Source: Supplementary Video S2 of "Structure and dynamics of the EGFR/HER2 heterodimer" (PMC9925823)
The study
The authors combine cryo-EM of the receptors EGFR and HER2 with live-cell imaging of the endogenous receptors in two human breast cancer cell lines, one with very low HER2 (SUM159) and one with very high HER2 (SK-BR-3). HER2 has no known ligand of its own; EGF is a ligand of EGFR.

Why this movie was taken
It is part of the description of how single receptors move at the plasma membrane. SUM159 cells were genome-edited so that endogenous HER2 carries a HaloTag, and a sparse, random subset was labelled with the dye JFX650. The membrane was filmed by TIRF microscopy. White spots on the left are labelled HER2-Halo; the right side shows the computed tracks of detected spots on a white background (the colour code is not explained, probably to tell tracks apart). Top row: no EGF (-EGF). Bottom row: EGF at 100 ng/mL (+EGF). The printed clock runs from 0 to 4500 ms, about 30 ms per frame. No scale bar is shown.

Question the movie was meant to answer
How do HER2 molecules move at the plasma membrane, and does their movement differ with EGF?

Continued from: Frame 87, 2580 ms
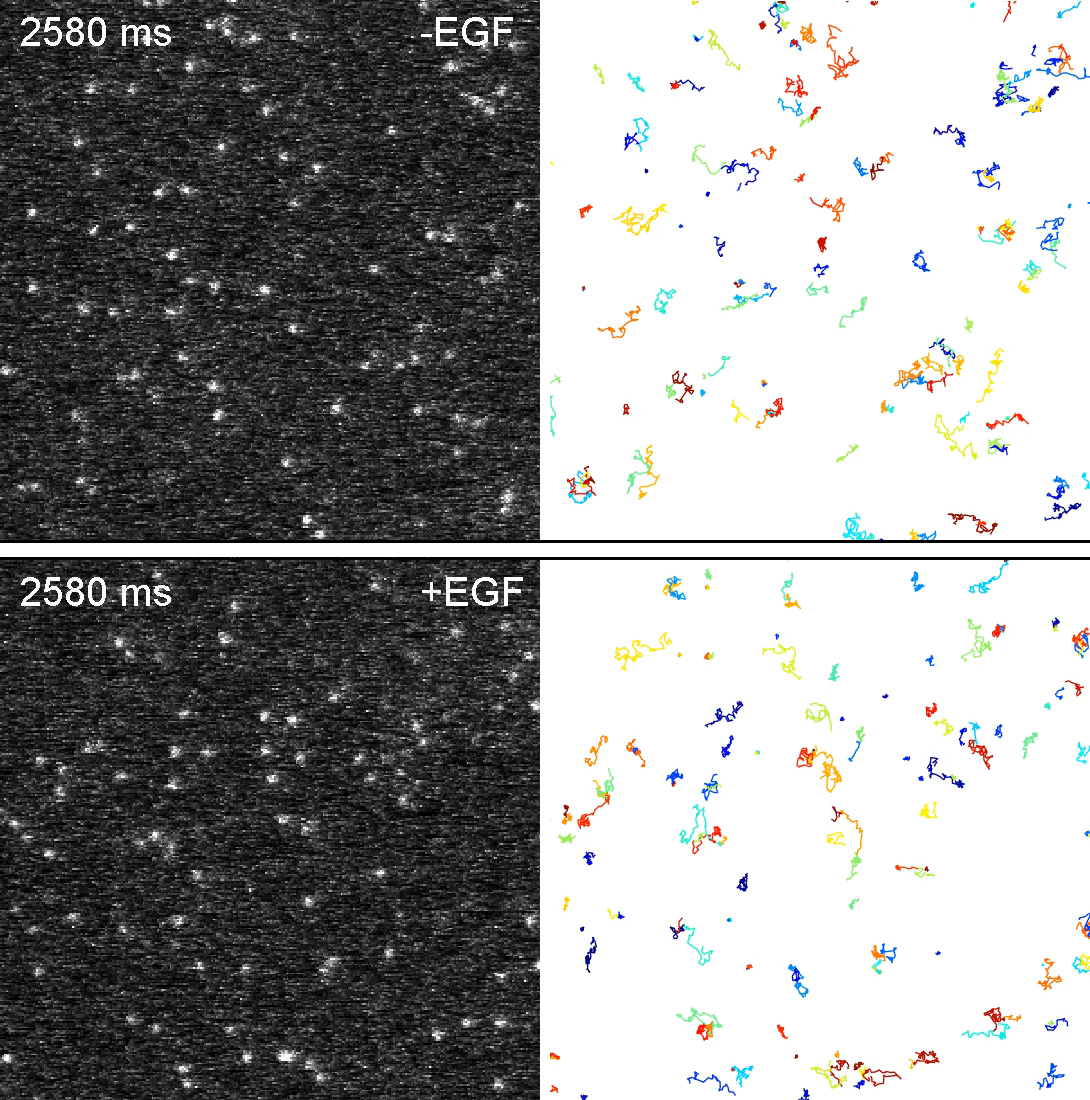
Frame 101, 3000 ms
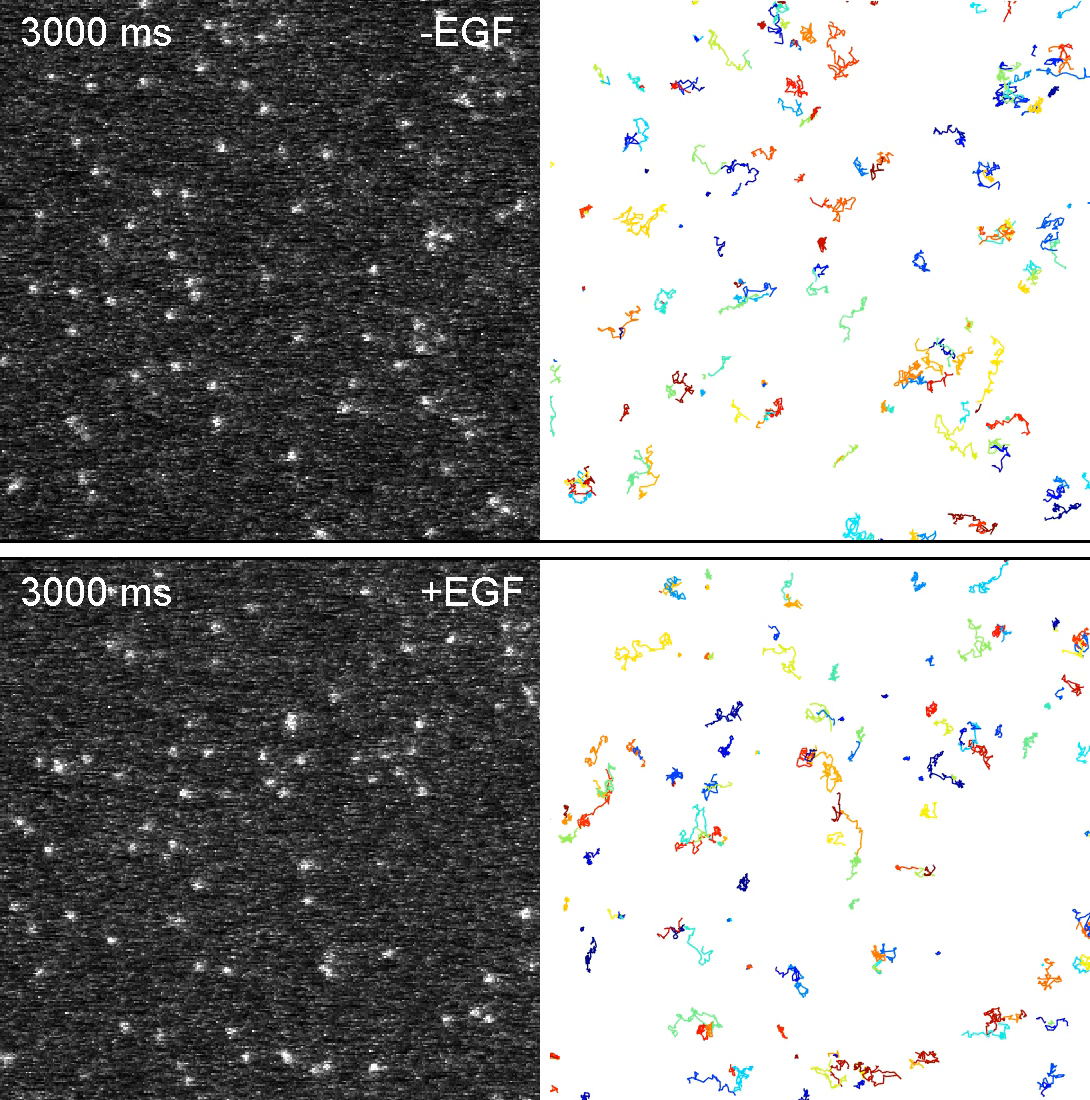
HER2 receptors crowd together both with and without EGF, and the contacts last about as long. With EGF, two receptors that started well separated approach steadily from 2580 ms, touch by about 2760–2790 ms and form one bright spot from 2850 ms that persists, elongated, at 3000 ms. Its long axis turns from side-by-side to nearly end-to-end, so two molecules probably move around each other within a small area, or are linked and rotating. Some 150 ms of contact is shorter than the half-second EGF contact that ended near 2130 ms, and unlabelled EGFR could be part of it unseen.

Without EGF, two receptors touch from about 2640 ms and, with a third, form the brightest spot in the field from about 2820 to 2940 ms, before opening into three resolved spots by 3000 ms. At least three labelled HER2 molecules can therefore gather without ligand and part again. Receptors wandering independently at this density would produce several overlaps this long, so neither event requires binding.

A few receptors in each condition extend their paths while most knots hardly change. With EGF the displacements are somewhat smaller on average, with overlapping uncertainty.

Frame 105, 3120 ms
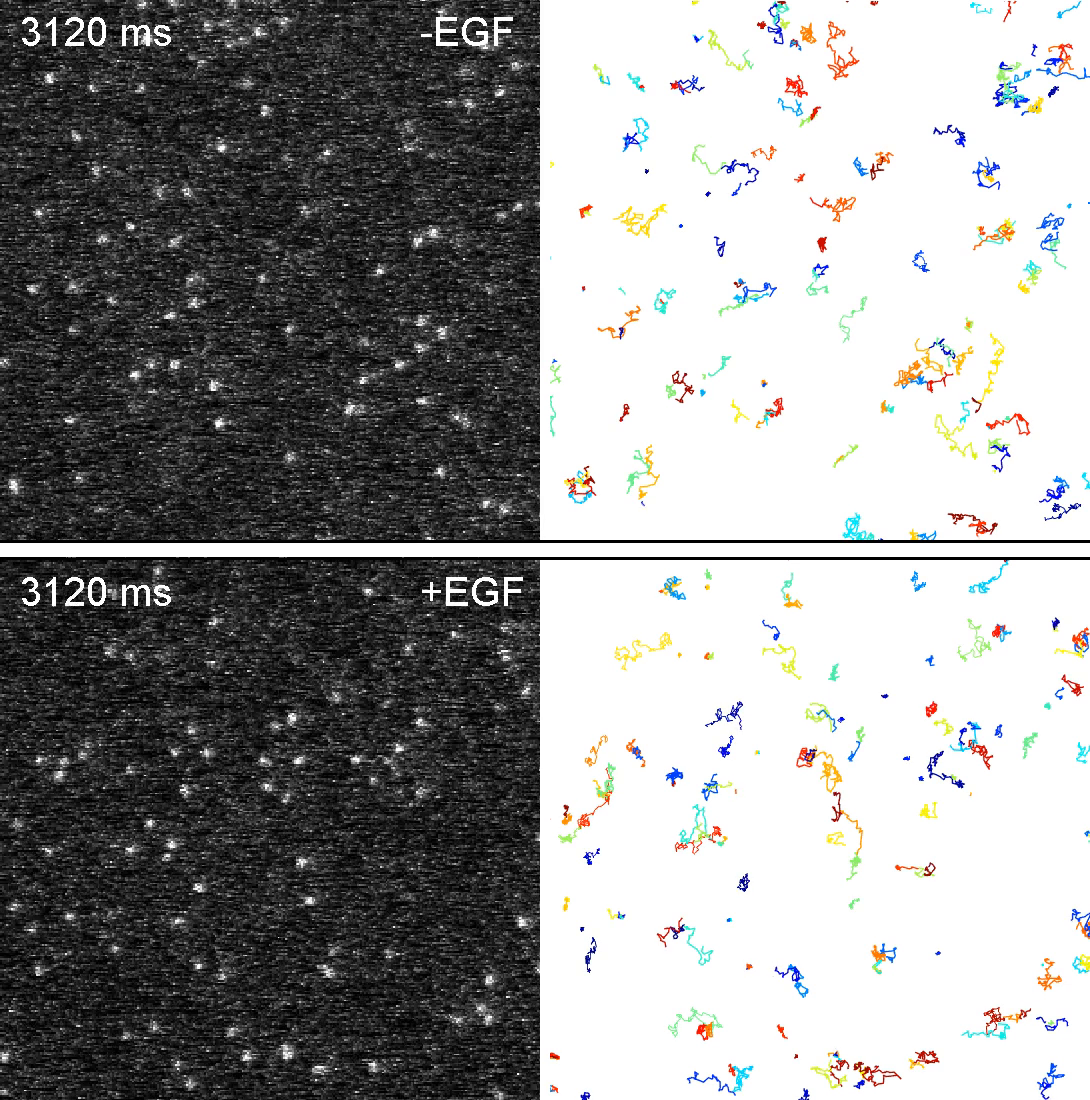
With EGF, the two HER2 receptors that had stayed together now begin to separate. Their shared bright spot is still compact at 3030 ms, resolves into two touching spots by 3060 ms, and opens to a clear gap at 3120 ms. They were merged for nearly 200 ms, yet remain close neighbours. This favours a transient contact, a shared small membrane compartment or a chance overlap over a stable dimer. It weakens the linked-and-rotating reading in my last note, though a short-lived complex that dissociated would look the same. Unlabelled EGFR could still accompany either receptor.

Without EGF, the cluster of three resolved at 3000 ms does not gather again. Two of its receptors stay about two spot widths apart from 3060 to 3120 ms while the third fades, probably through dye fluctuation or by drifting aside. The crowded region is again spread into a loose row. Parting after close contact therefore occurs with and without ligand. Tracks barely lengthen, so these 120 ms add no evidence about an EGF effect on mobility.

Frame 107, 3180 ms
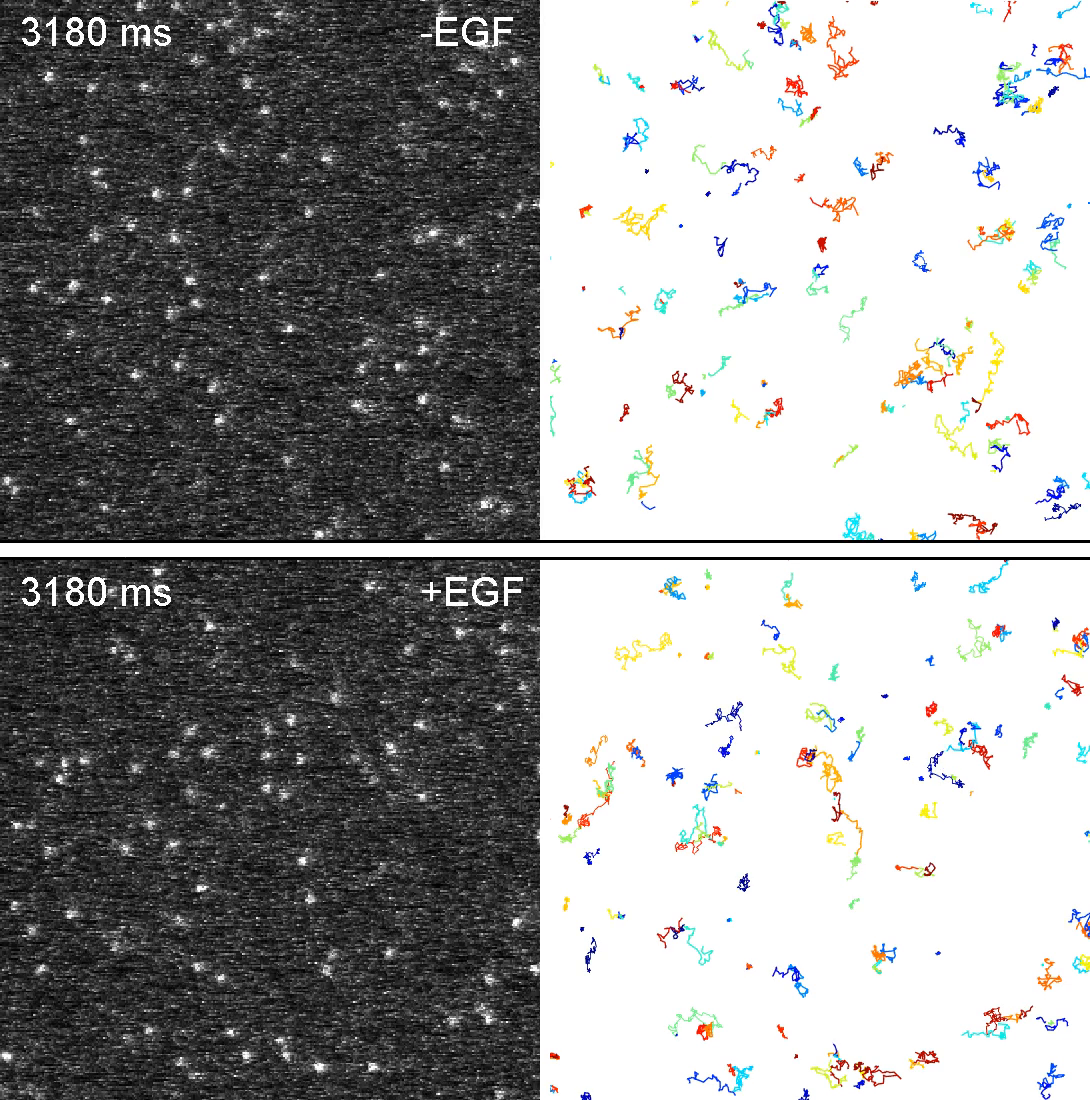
HER2 takes two more short diffusive steps, and in EGF close neighbours move in opposite senses: one pair draws together while another drifts apart. Two receptors that were resolved at 3120 ms are nearer by 3150 ms and blur into one elongated spot at 3180 ms. At only a step or so old, this contact could be overlap below the resolution limit as easily as pairing. Nearby, a bright HER2 and a dimmer neighbour widen their separation slightly in each frame, so they are probably not tightly bound. Two other neighbours keep almost the same gap, which 60 ms is too short to interpret.

Without EGF, one recently tracked receptor turns a barely started track into a short curved path, showing that it is mobile, while most knots there and in EGF do not grow. EGF still permits brief approach and separation, with no visible change in mobility.

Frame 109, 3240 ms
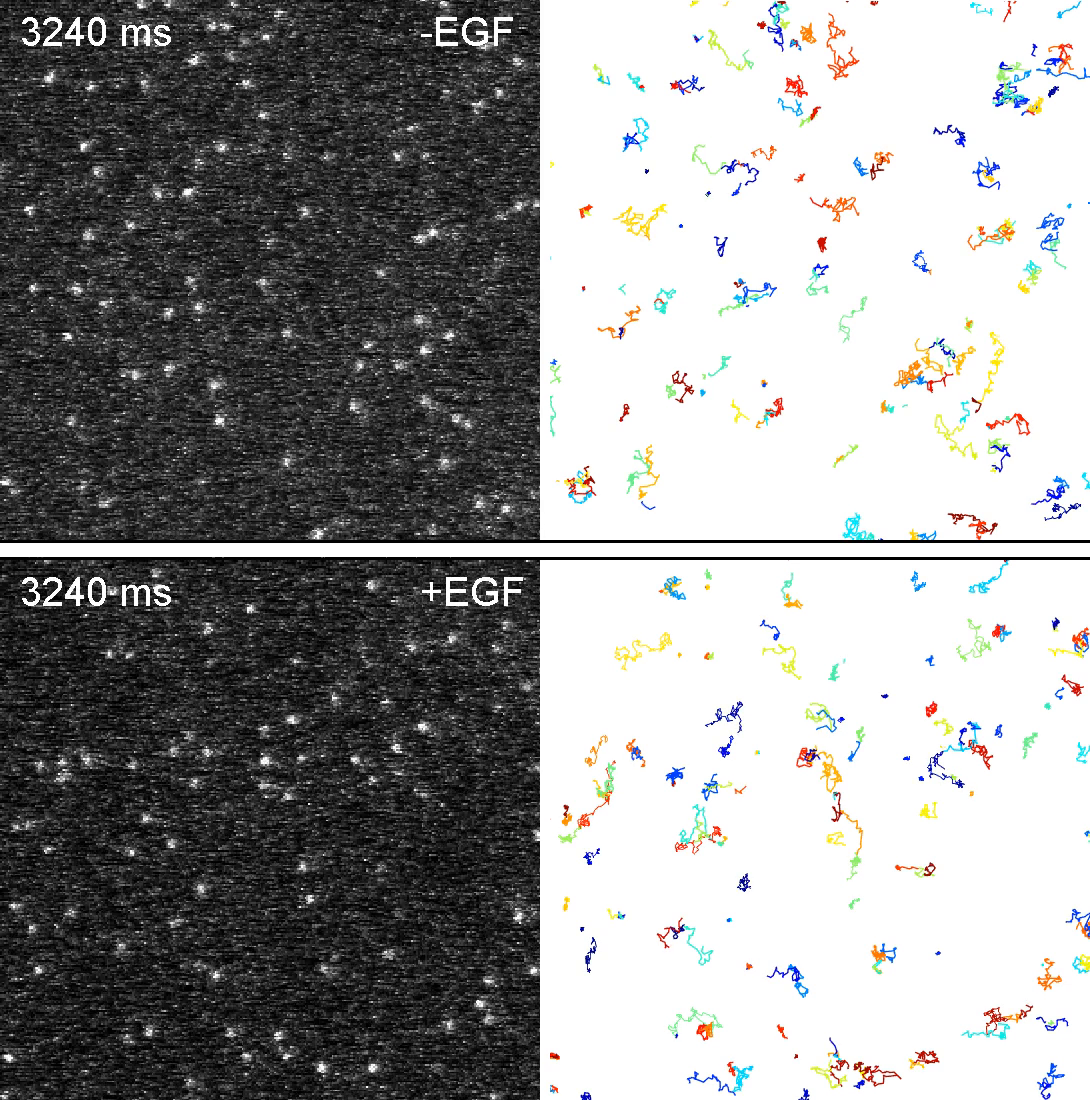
HER2 makes two more small diffusive steps, and an EGF-treated contact that had just formed already reopens. The two receptors that blurred into one elongated spot at 3180 ms are resolved again at 3210 ms and about two spot widths apart at 3240 ms. Contact that brief is what passing neighbours produce, although a very weak complex could also let go this fast. Another EGF-treated pair edges slightly closer and shares a broad, rather dim patch of signal at 3240 ms without collapsing into one compact spot, which suggests neighbours moving within the same small area. Unlabelled EGFR could accompany any of them.

Without EGF, one pair remains side by side with its spacing almost unchanged, while another drifts modestly apart. The crowded region reshuffles again, with dim spots brightening among the others, so individual receptors cannot be followed with confidence. Almost no tracks lengthen in either condition. Neighbours thus approach and separate with or without ligand, and 60 ms is too short to reveal an EGF effect on mobility.

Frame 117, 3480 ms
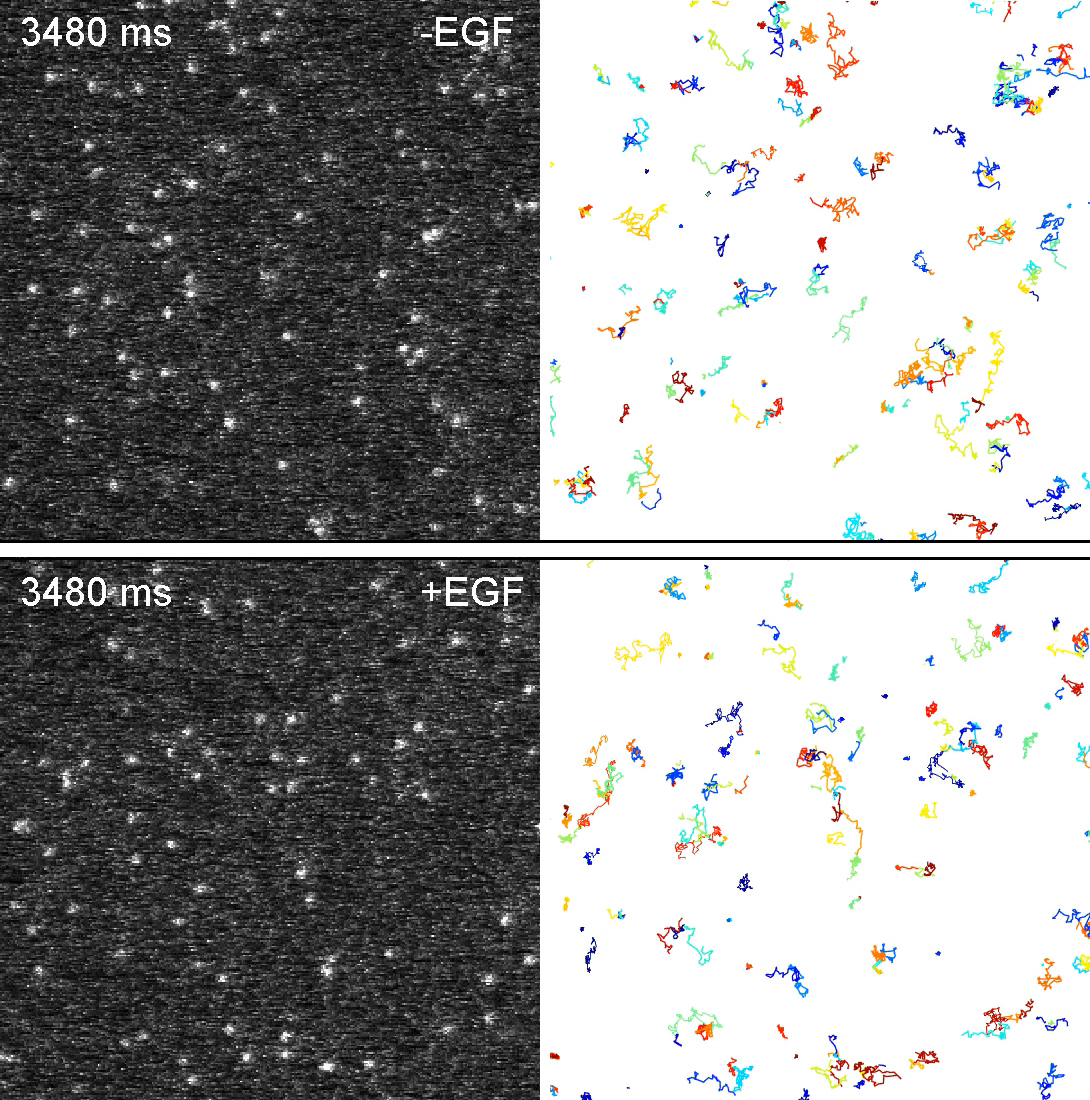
HER2 keeps moving over short distances, and in EGF one pair of receptors now travels side by side at a nearly constant gap from about 3270 to 3480 ms. Their shared persistence exceeds several diffusive steps, so they may be confined in the same small compartment or anchored near one another. Because they stay resolved, they are too far apart to be in direct contact as a dimer. In a crowded group nearby, other EGF-treated receptors draw into one bright, elongated spot by 3450 ms, which persists at 3480 ms, too recent to separate binding from overlap.

Without EGF, similar approaches occur: two well-separated receptors end side by side, and an elongated group contracts into a brighter, compact spot.

One receptor without EGF lengthens a curved path, and one with EGF extends outward by a spot width or more, while most knots hardly change. Crowding and local motion therefore still appear with and without ligand, with no visible EGF effect on mobility.

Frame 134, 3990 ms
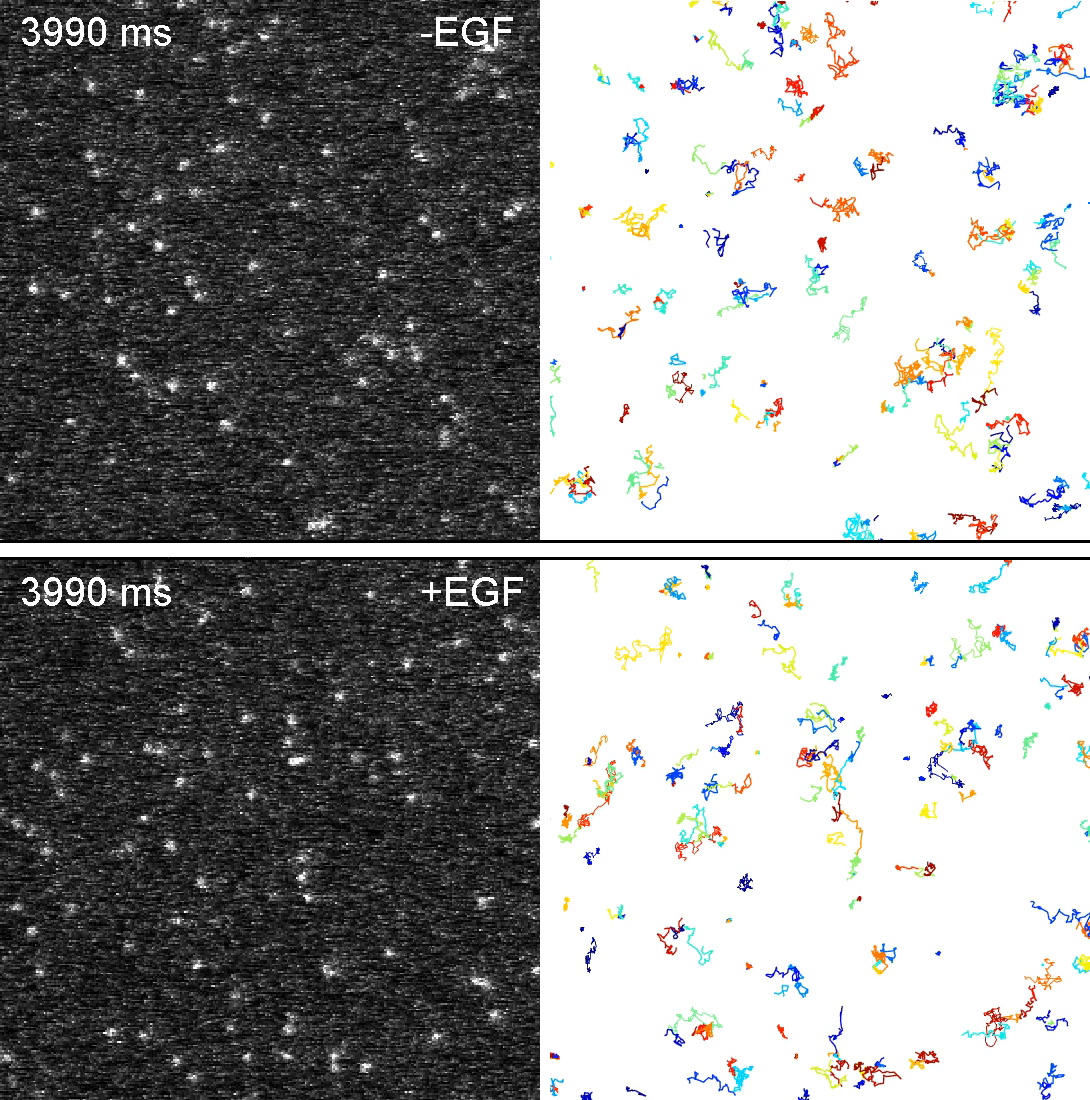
HER2 diffuses far enough over this half second for several receptors to leave their local patches, with EGF as well as without. The clearest is an EGF-treated receptor that runs out of a small track in a fairly straight path of several spot widths by about 3810 ms; others there extend winding tracks. EGF-bound EGFR, if paired with some of these receptors, has evidently not immobilized the whole population.

Two EGF-treated receptors touch from about 3750 ms and form one compact, bright spot at 3810–3900 ms. They show as two touching spots at 3930 ms and still share an elongated spot at 3990 ms. Contact of roughly 240 ms with changing spacing resembles earlier mergers that came apart, so weak association, shared confinement or chance overlap of slow neighbours remains as plausible as a dimer.

Without EGF, the crowded group lines up as a loose row around 3810 ms, then scatters into separate spots by 3990 ms, while a bright cluster elsewhere holds together throughout and broadens. Prolonged proximity therefore needs no ligand, and no EGF effect on mobility is apparent by eye in this interval.

